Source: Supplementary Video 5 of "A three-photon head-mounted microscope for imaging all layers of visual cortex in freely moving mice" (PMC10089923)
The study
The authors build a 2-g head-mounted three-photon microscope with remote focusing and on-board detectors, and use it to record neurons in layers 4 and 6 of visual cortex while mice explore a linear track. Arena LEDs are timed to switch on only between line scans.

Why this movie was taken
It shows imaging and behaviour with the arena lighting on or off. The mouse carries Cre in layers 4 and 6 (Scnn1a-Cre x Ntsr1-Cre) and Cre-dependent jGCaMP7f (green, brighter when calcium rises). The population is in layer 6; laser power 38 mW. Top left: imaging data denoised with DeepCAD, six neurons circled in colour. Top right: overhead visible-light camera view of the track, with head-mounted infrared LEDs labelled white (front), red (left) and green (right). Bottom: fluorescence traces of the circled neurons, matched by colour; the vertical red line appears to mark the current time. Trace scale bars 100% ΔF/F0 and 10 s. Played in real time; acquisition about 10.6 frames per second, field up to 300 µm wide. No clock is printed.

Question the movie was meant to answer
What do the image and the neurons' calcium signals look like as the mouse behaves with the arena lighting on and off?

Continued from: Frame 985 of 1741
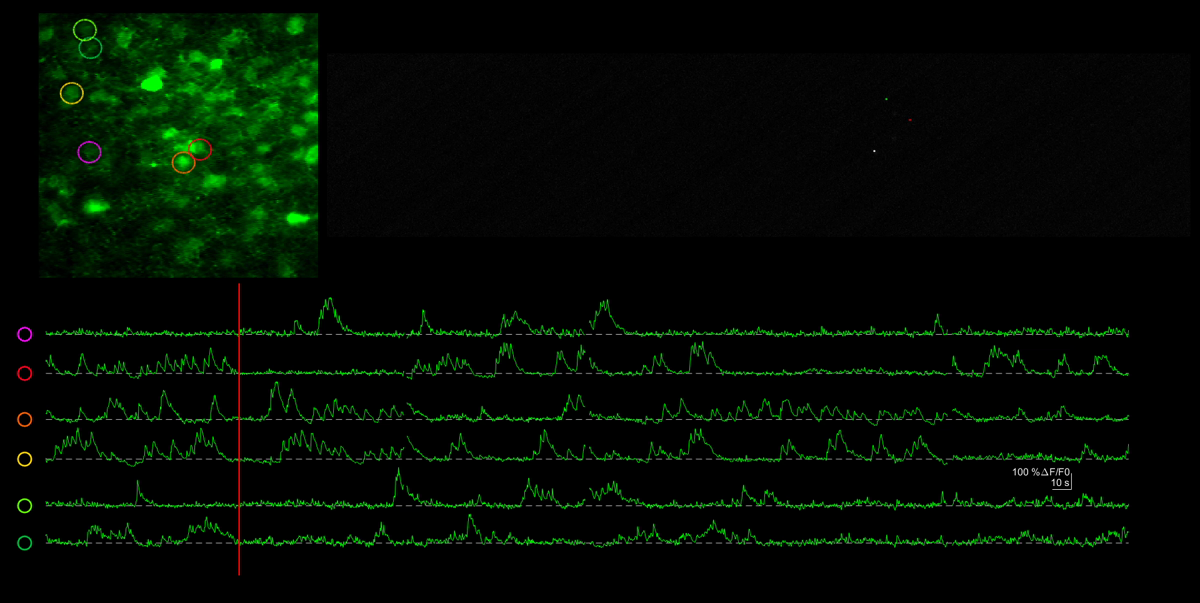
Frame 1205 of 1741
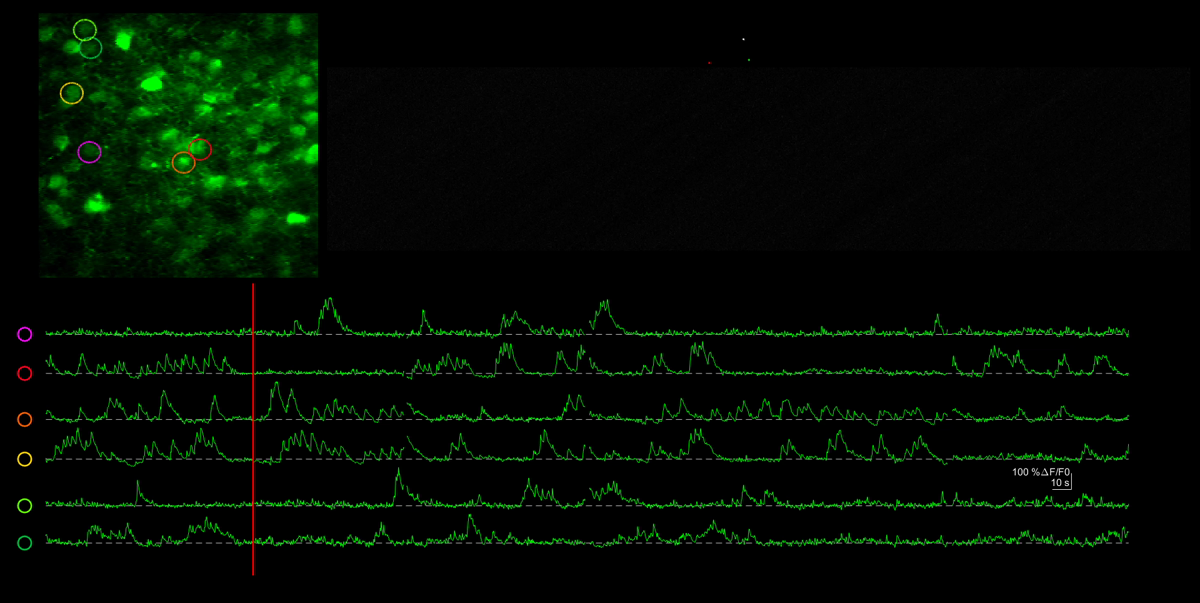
Layer 6 keeps a sparse active group through another seven seconds or so of darkness, and that group gains members. Within about a second an unringed soma touching the sixth-trace cell brightens, and it steps up again later. Another unringed neuron near the fifth- and sixth-trace cells rises from background from about three to four and a half seconds in and stays bright, probably through repeated spiking. The three unringed cells that lit up earlier hold their glow, so these cells do not need patterned visual input to stay active.

All six traced cells remain near baseline, including the sixth beside its newly bright neighbour, which argues against a field-wide change in brightness. The third soma still glows above a flat trace, so its brightness probably reflects resting indicator level rather than recent firing.

The mouse completes its turn and walks back the way it came for about four seconds, then pauses and turns its head right, toward and over the far wall. Neither act recruits the traced cells. The first newcomer brightens as the walk starts and the second around its end, before most of the rightward turn, so that turn probably did not trigger either. Movement, touch or arousal could have contributed, but single onsets cannot separate them from spontaneous firing.

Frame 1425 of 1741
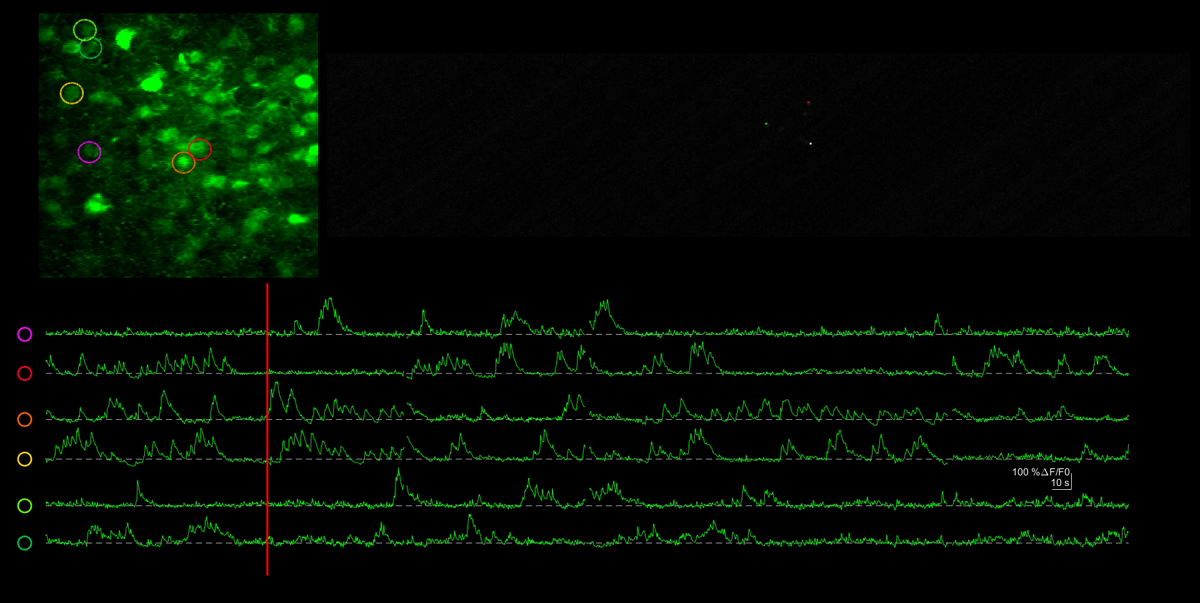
Layer 6 gains more active cells in continuing darkness, again outside the traced set. An unringed neuron at the edge of the field opposite the first-trace cell brightens from about one and a half seconds in, reaches its peak at about four and stays bright, probably through repeated spiking. The same soma had a short transient in light, so darkness is not required for it to fire. A central unringed profile brightens soon after. The earlier long-glowing cells stay bright, so firing here still needs no patterned visual input.

The mouse turns its head right to face along the track and keeps it over the far wall for about three to four seconds, then swings it across the track toward the near side. The edge cell lights up while the head still points along the track, before the larger swing, and outlasts it. Head motion, touch or arousal could contribute, but the large swing cannot have triggered it.

A cell near the first-trace neuron brightens early and then fades smoothly over about four seconds, probably a short burst being cleared. The soma touching the sixth-trace cell also fades, then starts to brighten again. The third-trace soma looks brighter toward the end, as the cursor reaches the foot of a sharp rise: probably the first burst to re-emerge in a traced cell since lights-off.

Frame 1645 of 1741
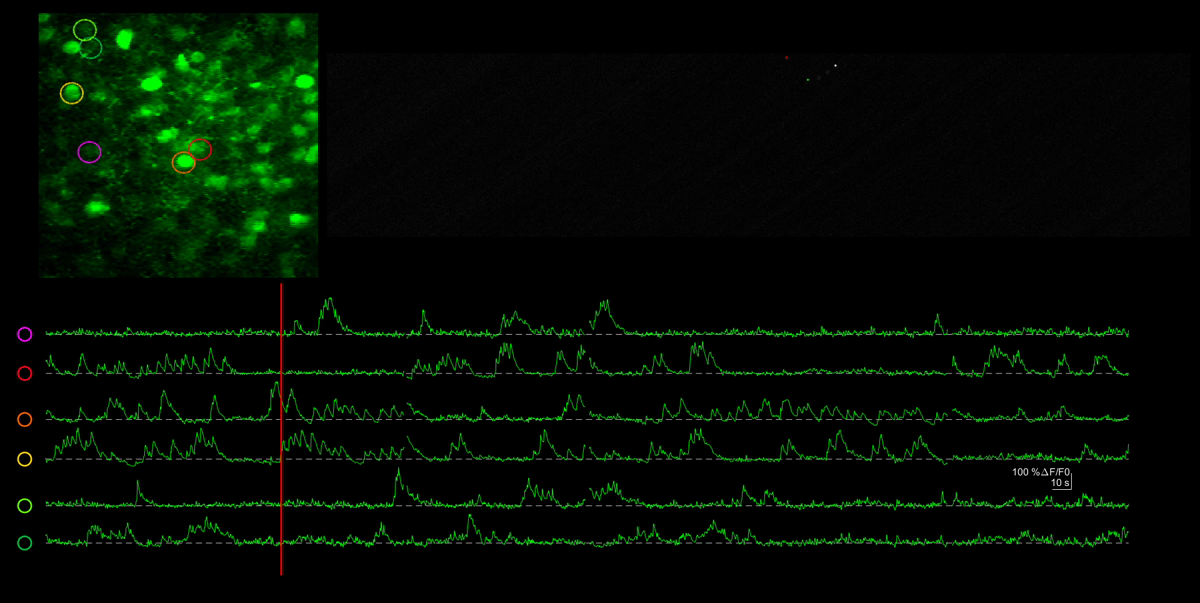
Two of the traced layer 6 neurons resume firing in the dark, so their earlier silence was not simply a loss of visual drive. The third-trace soma brightens over about two seconds and stays bright as its trace runs through a peak of roughly 220% ΔF/F0, against about 130% at its highest in the light, then starts to fall. Its touching neighbour, the second-trace cell, stays flat, so light spill or a field-wide focal shift is unlikely. In the last second or so the fourth-trace soma lights up as its trace starts a steep rise, so separate cells are recruited in sequence.

The mouse swings its head back along the track, turns right to the near side, holds roughly there, then turns left about a quarter turn or slightly more. The third burst spans opposite turns, so no single direction explains it. The fourth cell brightens just after the left turn ends, so vestibular input or arousal could contribute, but one pairing cannot show it.

Outside the traced set, two more unringed cells brighten and then fade, one over about two seconds and the other over several, and the soma touching the sixth-trace cell climbs again and stays bright. These are probably bursts of different length, though local focal shifts are possible.

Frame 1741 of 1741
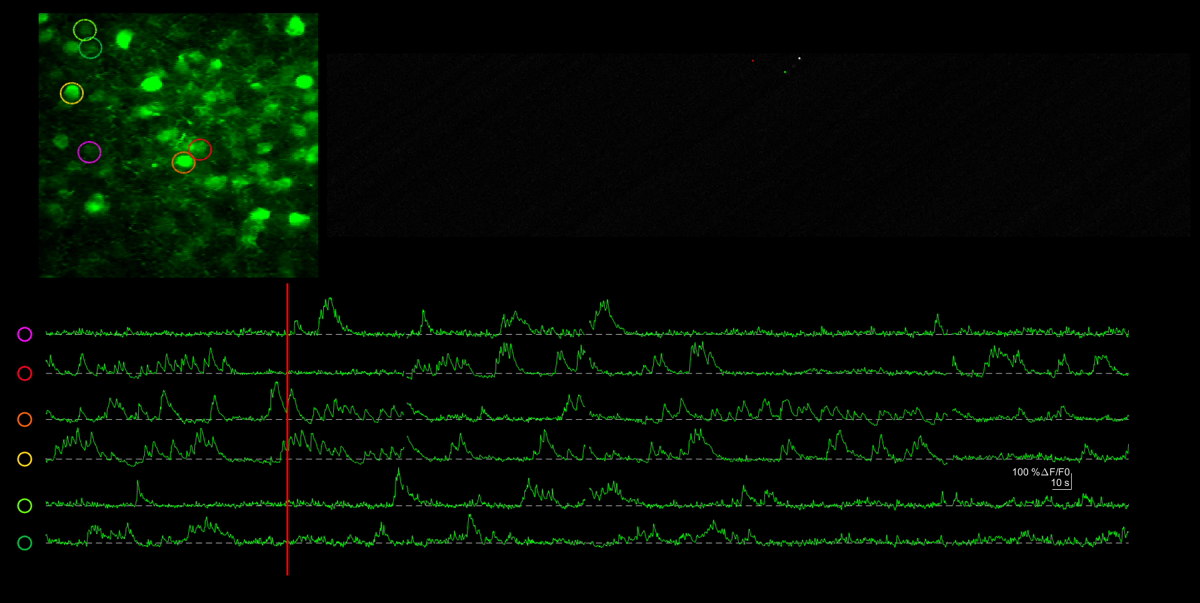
Layer 6 keeps firing in the dark, about half a minute after lights-off. The fourth-trace soma brightens further and its trace reaches a peak about a second in, then sags partway and begins to climb again at the cursor, probably because repeated spikes add calcium before it clears. The third-trace cell's trace dips and starts to rise again, so a second burst is probably beginning. The other four traces stay near baseline, which again points to selective recruitment rather than a global rise in activity.

For most of these three seconds the mouse holds its place along the track, with a brief right turn and return, then pulls its head back. Outside the traced set, two somata on the side opposite the first-trace cell brighten: one in the first second, before the turn, and the other progressively from around the turn to the end, while the cell beside it fades. Both probably reflect spiking. A faint soma beside the first-trace cell appears around the right turn, and a neighbour changes shape soon after, so a posture-linked focal shift could explain both.

The movie shows that both lighting states support sparse, shifting activity; one transition cannot isolate what light contributes.

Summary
Layer 6 neurons, probably corticothalamic cells that feed back to visual thalamus, integrate visual, movement and state inputs. Spiking lets calcium in, and jGCaMP7f reports it with a slow decay. Times assume 30 movie frames per second, which the cursor's travel against the 10 s scale bar supports.

In light (0–25 s), activity was sparse and moved from cell to cell. The fourth-trace cell climbed to a peak near 13 s, the sixth peaked near 16 s, the second brightened again at about 14.5 s and had its strongest transient at 17–18.5 s, and its neighbour, the third, rose from about 17.5 s, peaked near 20 s and fell back by 25 s. The first and fifth stayed near baseline through turns, pauses and walking. The traced group was already declining when the lights went off at about 25.5 s.

In darkness, the traced cells settled near baseline while several unringed somata lit up in turn, some staying bright for many seconds, as the mouse turned round and walked back. The third cell resumed firing from about 47.5 s, peaked near 52.5 s and was rising again at the end (58 s). The fourth climbed from about 54 s to a peak near 56 s, then sagged partway.

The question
The movie answers this partly. It shows clearly that individual somata and their transients stay readable in both conditions: frames 421 and 697 in light, 1205 and 1741 in darkness. Across the switch (frames 761–765), neither background nor somata changed by more than about 2%, so arena light adds little to the image. The somata kept their positions throughout. Activity remains sparse and selective in both states, while its members change.

It does not show what light or movement does to firing. There is one lights-off transition, no return to light, a decline that began earlier, and freely varying behaviour. With six traces and no repeats, behavioural pairings could be chance.

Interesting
First, several unringed cells became active after lights-off, and some stayed bright for many seconds (frames 985–1741); the number of bright profiles rose from roughly 10–15 in light to about 20 late in darkness. They may favour darkness or be released from inhibition, although at least three of them had also brightened at some point in light. Confidence is low, because slow drift in activity or a small focal shift could contribute. Repeated, randomised light switches with volumetric imaging would test this.

Second, the touching second- and third-trace cells fired separately: in light the second peaked first and was falling as the third climbed (frames 477–697), and the third fired alone in darkness (1425–1645). They may receive different inputs despite their proximity. I am confident the signals differ, but not of the cause. Long recordings with pairwise correlations, then connectivity mapping or paired recording, would test this.

Third, the third cell's burst in darkness reached about 220% ΔF/F0, against about 130% in the lit part of the movie. Removing visual input might unmask movement or arousal drive; in other work, retrosplenial cells that project to layer 6 corticothalamic neurons respond to head rotation in total darkness [PMC5896233]. Confidence is low, because this is one cell and one burst. Pupil and head-motion tracking across many light–dark cycles, with retrosplenial input silenced, would test this.

